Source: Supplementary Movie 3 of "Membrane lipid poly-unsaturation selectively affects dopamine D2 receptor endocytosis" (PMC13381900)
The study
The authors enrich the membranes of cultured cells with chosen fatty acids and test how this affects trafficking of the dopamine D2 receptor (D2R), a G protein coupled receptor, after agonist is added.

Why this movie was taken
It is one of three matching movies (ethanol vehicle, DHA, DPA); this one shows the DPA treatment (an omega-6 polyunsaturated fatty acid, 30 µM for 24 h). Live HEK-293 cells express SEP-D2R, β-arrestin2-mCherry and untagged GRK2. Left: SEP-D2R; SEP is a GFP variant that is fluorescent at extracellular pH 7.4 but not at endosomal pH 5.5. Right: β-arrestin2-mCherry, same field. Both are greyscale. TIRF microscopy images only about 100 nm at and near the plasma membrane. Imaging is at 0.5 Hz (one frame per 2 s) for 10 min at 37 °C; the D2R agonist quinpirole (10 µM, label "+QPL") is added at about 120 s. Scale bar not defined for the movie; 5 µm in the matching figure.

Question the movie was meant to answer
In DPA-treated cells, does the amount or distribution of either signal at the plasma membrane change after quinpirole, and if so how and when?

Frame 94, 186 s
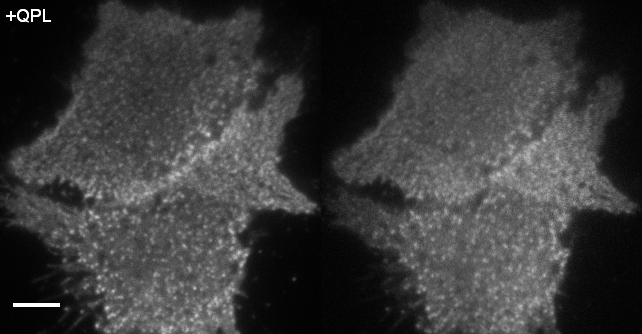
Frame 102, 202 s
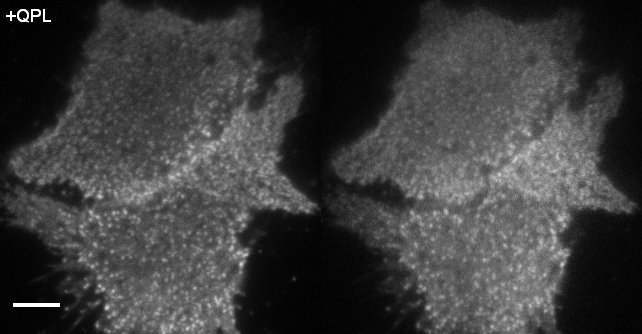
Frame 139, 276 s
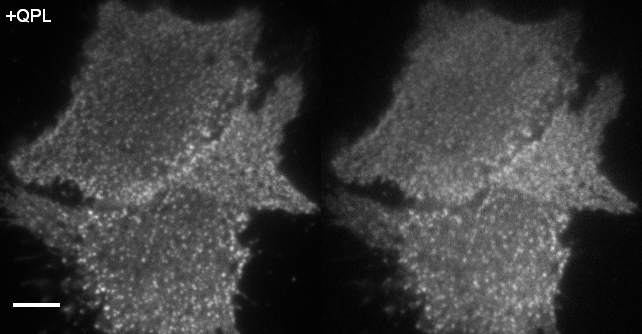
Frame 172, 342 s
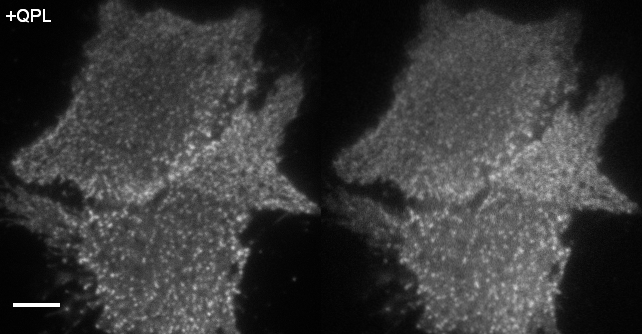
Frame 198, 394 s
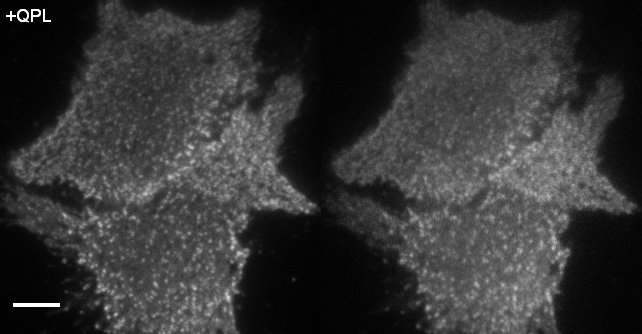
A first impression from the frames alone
Unusually long-lived sites under DPA: most keep their place for minutes. Seen: dense puncta remain through the plateau and many bright ones are recognisable from sheet to sheet. Earlier analysis found about 70% of bright sites with a partner in place 200 s later (chance about 10%), against mostly about 40% in the vehicle and DHA recordings (53% for arrestin with DHA). Known: ordinary coated pits commonly mature and leave in tens of seconds. Inference: DPA-rich membrane could slow pit bending or scission so receptor is held but not internalized; repeated pit formation at hotspots, flat plaques, or simple cell-to-cell variation could give the same result.

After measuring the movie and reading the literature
Receptor sites persist for minutes in one recording
In the single DPA-treated field (three neighbouring cells), about half of the bright receptor–arrestin spots stay lit in one place for over three minutes, more than in the one vehicle and one DHA field, but another recording from the paper comes close, so nothing here shows that the fatty acid is the cause.

One limit comes first: there is one field per treatment, so no test of a DPA effect is possible here, and neither clathrin nor scission was imaged in this cell.

When quinpirole is added, D2R and β-arrestin2 gather at spots on the adherent membrane. The first reader noticed that in the DPA recording the spots stay put. They do, in 3 of 3 cells. After drift correction, 48-66% of the brightest spots have a partner at the same place 200 s later, against 30-33% in the vehicle field, 21-46% in the DHA field and 4-8% by chance. A single automatic mask over each field gives 56/57%, 31/33% and 30/35%. At full sampling, 37-54% of DPA sites stay continuously above half of their initial excess for 200 s, against 9-18% in vehicle and 9-30% in DHA. The DPA image is also the cleanest, an obvious trap; adding noise or comparing spots of equal contrast leaves the partner difference standing, though continuous occupancy falls.

The cause is another matter. Stable positions are already commoner in this field before agonist: 35-55% of baseline spots persist 100 s, against 11-34% in vehicle, although DHA overlaps with 20-44%. Sites formed only after agonist are longer-lived too (44-57% against 22-30%), which pre-existing structures alone do not explain. Movie 4, D2R under a pH-switching protocol with treatment unstated, has an intermediate partner fraction (39/45%) but continuous occupancy of 46/55%, close to DPA's 56/57% by the same rule. So minute-long D2R sites are not confined to the DPA field.

The paper reports no lifetimes in what I read. It shows unchanged cluster number but fewer scission events with both fatty acids (Fig. 7E,F), implying slower turnover for both; yet the DHA field shows no prolongation. Mean cluster intensity does not decay more slowly with DPA (Fig. 6B; Supplementary Fig. 4B). Fig. 7C already shows minute-long receptor lines with occasional vesicles. A bending block by polyunsaturated lipid is disfavoured: such lipids ease dynamin-driven vesiculation in vitro (PMC5903860).

Minute-long residence with normal clustering is known for mu-opioid receptors (PMC3470869) and prolonged dwell for CB1 (PMC4227836); plaques lasting about 270 s are a standing alternative (PMC2731173). I conclude that the observation is sound for this field. That field variation is its likeliest cause is inference. The authors' 13-14 cells per condition could settle it.

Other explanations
1. DPA slows cluster turnover or scission (about 20%). For: cluster number unchanged with fewer endocytic events (Fig. 7E,F) implies less turnover per cluster. Against: same arithmetic for DHA, not prolonged here; scission-aligned kinetics reported unaffected (Fig. 7J,K); mean cluster intensity under DPA decays no more slowly than in vehicle (Fig. 6B), and with dopamine it ends lower (Supplementary Fig. 4B); transferrin receptor uptake unaffected; polyunsaturated phospholipids ease dynamin-driven vesiculation in vitro (PMC5903860; C22:5 not tested there). A general bending block is therefore disfavoured; weaker arrestin coupling would fit better.
2. Flat plaques (a form of the best explanation): plaques 271±141 s, pits about 62 s, plaques only on the adherent face (PMC2731173). Untested here.
3. Refilled hotspots as main cause (about 10%): sites stay above half excess, but molecular exchange or back-to-back pits within 6 s remain possible. Fig. 7C shows minute-long lines with sporadic acid-resistant vesicles, so persistence is not proof of absent scission.
4. Noise, contrast, drift or flow (about 5%): partner measure survives matching; continuous measure is partly noise-sensitive.

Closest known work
Nearest: PMC3470869 (opened, passages): mu-opioid receptor pits linger; lysine mutants cluster normally but often persist for minutes before scission. Same phenotype; cause is ubiquitination, no lipid. What is left as new is only a possible DPA association, n = 1 field.
PMC4227836 (opened, passages): SEP-CB1R with arrestin in HEK293, TIRF; agonist-specific dwell, prolonged by dyngo-4a. Same readout; other receptor, no lipid.
PMC2731173 (opened, passages): pits about 62 s, plaques 271±141 s. No GPCR.
PMC5903860 (opened, passages): polyunsaturated phospholipids ease fission in vitro; opposite to the reader's mechanism.
Not opened, abstract only: PMC5589927 (D2S/D2L internalization, TIRF, CHO), PMC7933808 (DHA and EGFR nanoclusters).
None of my search results measures GPCR pit residence after DPA enrichment.

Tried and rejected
Whole-image correlation as persistence measure: inflated by static structure (DHA pre/post 0.60-0.76). Lateral flow as cause of vehicle losses: rejected. Noise or brightness as full cause: rejected for partners; continuous occupancy does fall with noise. Restriction to the lower cell: rejected. First uniform comparison crashed and was rerun successfully: the single high Movie 4 tile (53-67%) overstated that movie's partner fraction (39/45% over the whole mask), but its continuous occupancy does overlap DPA.

